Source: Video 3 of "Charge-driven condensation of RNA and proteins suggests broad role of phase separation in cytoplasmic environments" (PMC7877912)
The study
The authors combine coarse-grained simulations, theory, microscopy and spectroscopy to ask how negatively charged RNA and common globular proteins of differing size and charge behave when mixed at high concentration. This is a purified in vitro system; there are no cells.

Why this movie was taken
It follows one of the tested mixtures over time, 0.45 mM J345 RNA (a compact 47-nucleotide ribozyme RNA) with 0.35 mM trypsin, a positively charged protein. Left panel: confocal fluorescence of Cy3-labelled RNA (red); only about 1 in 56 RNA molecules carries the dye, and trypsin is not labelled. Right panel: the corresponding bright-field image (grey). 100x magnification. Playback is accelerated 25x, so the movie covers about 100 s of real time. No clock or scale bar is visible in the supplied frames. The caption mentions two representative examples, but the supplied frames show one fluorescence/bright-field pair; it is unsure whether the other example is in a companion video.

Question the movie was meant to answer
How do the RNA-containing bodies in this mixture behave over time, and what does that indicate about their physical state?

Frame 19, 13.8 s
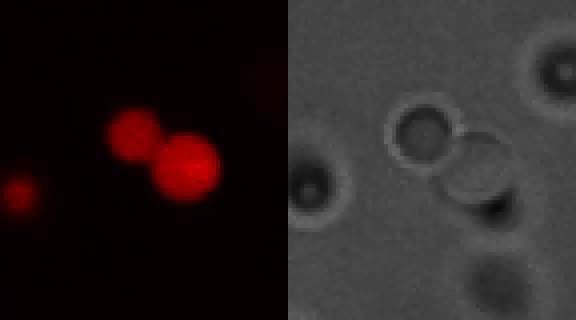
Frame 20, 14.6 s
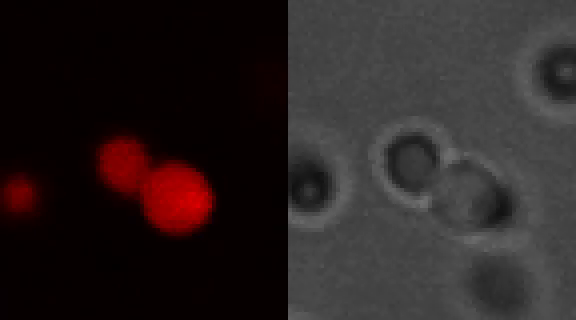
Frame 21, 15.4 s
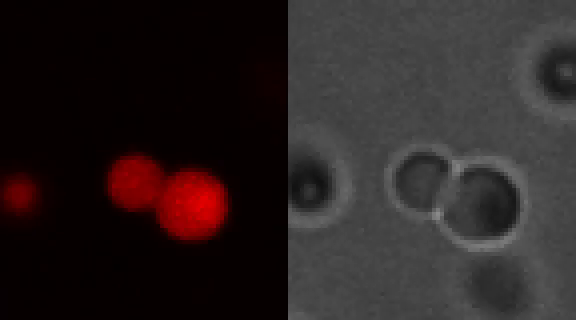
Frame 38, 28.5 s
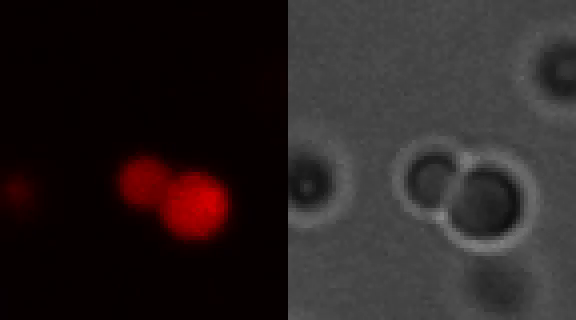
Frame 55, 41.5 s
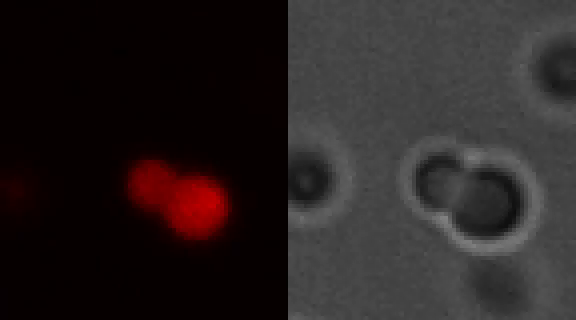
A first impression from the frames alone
Possible hidden three-body merger: the underlying body disappears and the final droplet rests over it. Seen: the larger body moves over a dark settled body at 13.8-15.4 s. That body's dark profile is visible as a patch inside it, fades by about 28.5 s and never returns. The final round body is centred almost over the original position of the settled body, beyond the larger partner's pre-fusion centre and away from the smaller one. Known: two free droplets should relax around their common centre of mass, between the lobes. Inference: the upper droplet may have spread over, been pulled toward and absorbed the settled one. Simple anchoring plus optical masking of the lower body is the main alternative.

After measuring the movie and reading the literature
Droplet pair lands on a stuck third body
The two RNA–trypsin droplets shown merging stop drifting when they land over a third, stationary body, and the merged drop ends close to that body's position, but the movie cannot show whether the third body was absorbed or is simply hidden underneath.

The decisive test, whether the third body survives under the fused drop, cannot be run on this movie: there is no z-stack. The nearest control came out against absorption. As the droplet first slides over the body in frame 19, the covered strip of it vanishes (74 against 36 before) while the uncovered part stays fully dark. A droplet can therefore hide this body without absorbing it.

What is seen, in one event, is this. A dark body sits still for 18 frames. A floating doublet moving 13-33 pixels per frame arrives over it and is almost still within two frames. Earlier close approaches to two other dark bodies did not hold a droplet, so capture is 1 of 3, although contact in the other two is unproven. The final drop lies about 27 pixels, roughly 0.8 µm, from the pair's shared centre of mass and 6-10 pixels from the third body. That offset is firm. The smaller 8-pixel shift past the larger partner's centre is not, because defocus moves positions as much.

The body's shadow stays visible inside the larger droplet when fully covered and fades with a half-time near 17 s, later than the first reader wrote: two thirds remained at 28.5 s. Two uncovered bodies kept their contrast, which favours a real change. Against it, the left body's confocal red fell to the same 22%, showing that the focal plane was moving. Volume is no help: two and three bodies differ by 1.5 pixels in radius, inside the scatter.

Video 2 gives mixed evidence. Its fusion also ends off-centre near a stationary dark body, making 2 of 2 filmed fusions. But its dark core keeps its contrast after merging, so loss of darkness is not a reliable mark of fusion. No fusion without a stationary body was filmed, so the cause of the off-centre finish, adhesion to the body or to the glass, is inferred. I put absorption at about 40% and masking at about 45%.

The paper says droplets merge over about a minute and infers liquid behaviour. Figure 4M shows this event with the settled body nearly cropped out of its first panel and the later patch unlabelled. The liquid conclusion stands either way. The nearest opened paper already describes charged droplets falling, fusing and settling on a coverslip, and adhesion to glass is a known concern. What is left is a modest caveat about one example: its timing should not be used as a free two-droplet relaxation time.

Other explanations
1) Body remains underneath, optically masked: about 45%, now slightly the leading reading. For: direct masking in frames 19-20; focal drift during the fade. Against: at frames 21-30, when fully covered, the body is still visible (32-33 against 29.6 before), so masking depends on droplet height or focus and is not constant; the uncovered bodies do not fade in frames 21-61.
2) Anchoring to glass beside the body, which is displaced or flattened: about 10%. No displaced body is seen.
3) Bleaching or stage drift: under 5%. Bright-field does not bleach; upper-right and lower fiducials move 0.7 px or less over frames 21-61.
4) Overshoot beyond the larger lobe is a defocus shift: plausible for the 8 px overshoot, not for the 27 px offset.

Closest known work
Nearest opened: PMC8514506 (passages read): oppositely charged binary droplets 'fall under gravity, fuse, and settle on a coverslip'. Same behaviour; it measures rheology and tension, not where a fused drop ends up.
PMC11145189 (passages read): condensate-glass adhesion can alter properties, and reduced mobility goes with smaller condensates, likely through less Brownian coalescence. Same concern; no stacked three-body event in those passages.
PMC10044877 (Methods passages read): DNA droplet fusion on BSA-coated glass.
PMC11919390 (abstract only): wetting and contact angles, with optical aberrations.
Source: PMC7877912.
Left as new: only that this published two-droplet example involves a third stationary body and an off-centre finish. Seven searches were run; none listed a masked third body in a fusion, but the search was shallow.

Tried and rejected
Volume closure, two against three bodies: no power (42 against 43.5 px, fits scatter 41-44). Integrated red: about 850k to 218k as the section leaves the drop, so no volume. Overshoot as proof of pull: within defocus error. Outward spreading: red edge nearly fixed; bright-field edge expands with defocus. Patch fade as proof of absorption: rejected after the masking control and Video 2's persistent core. Body as a general trap: 1 of 3 close approaches held.

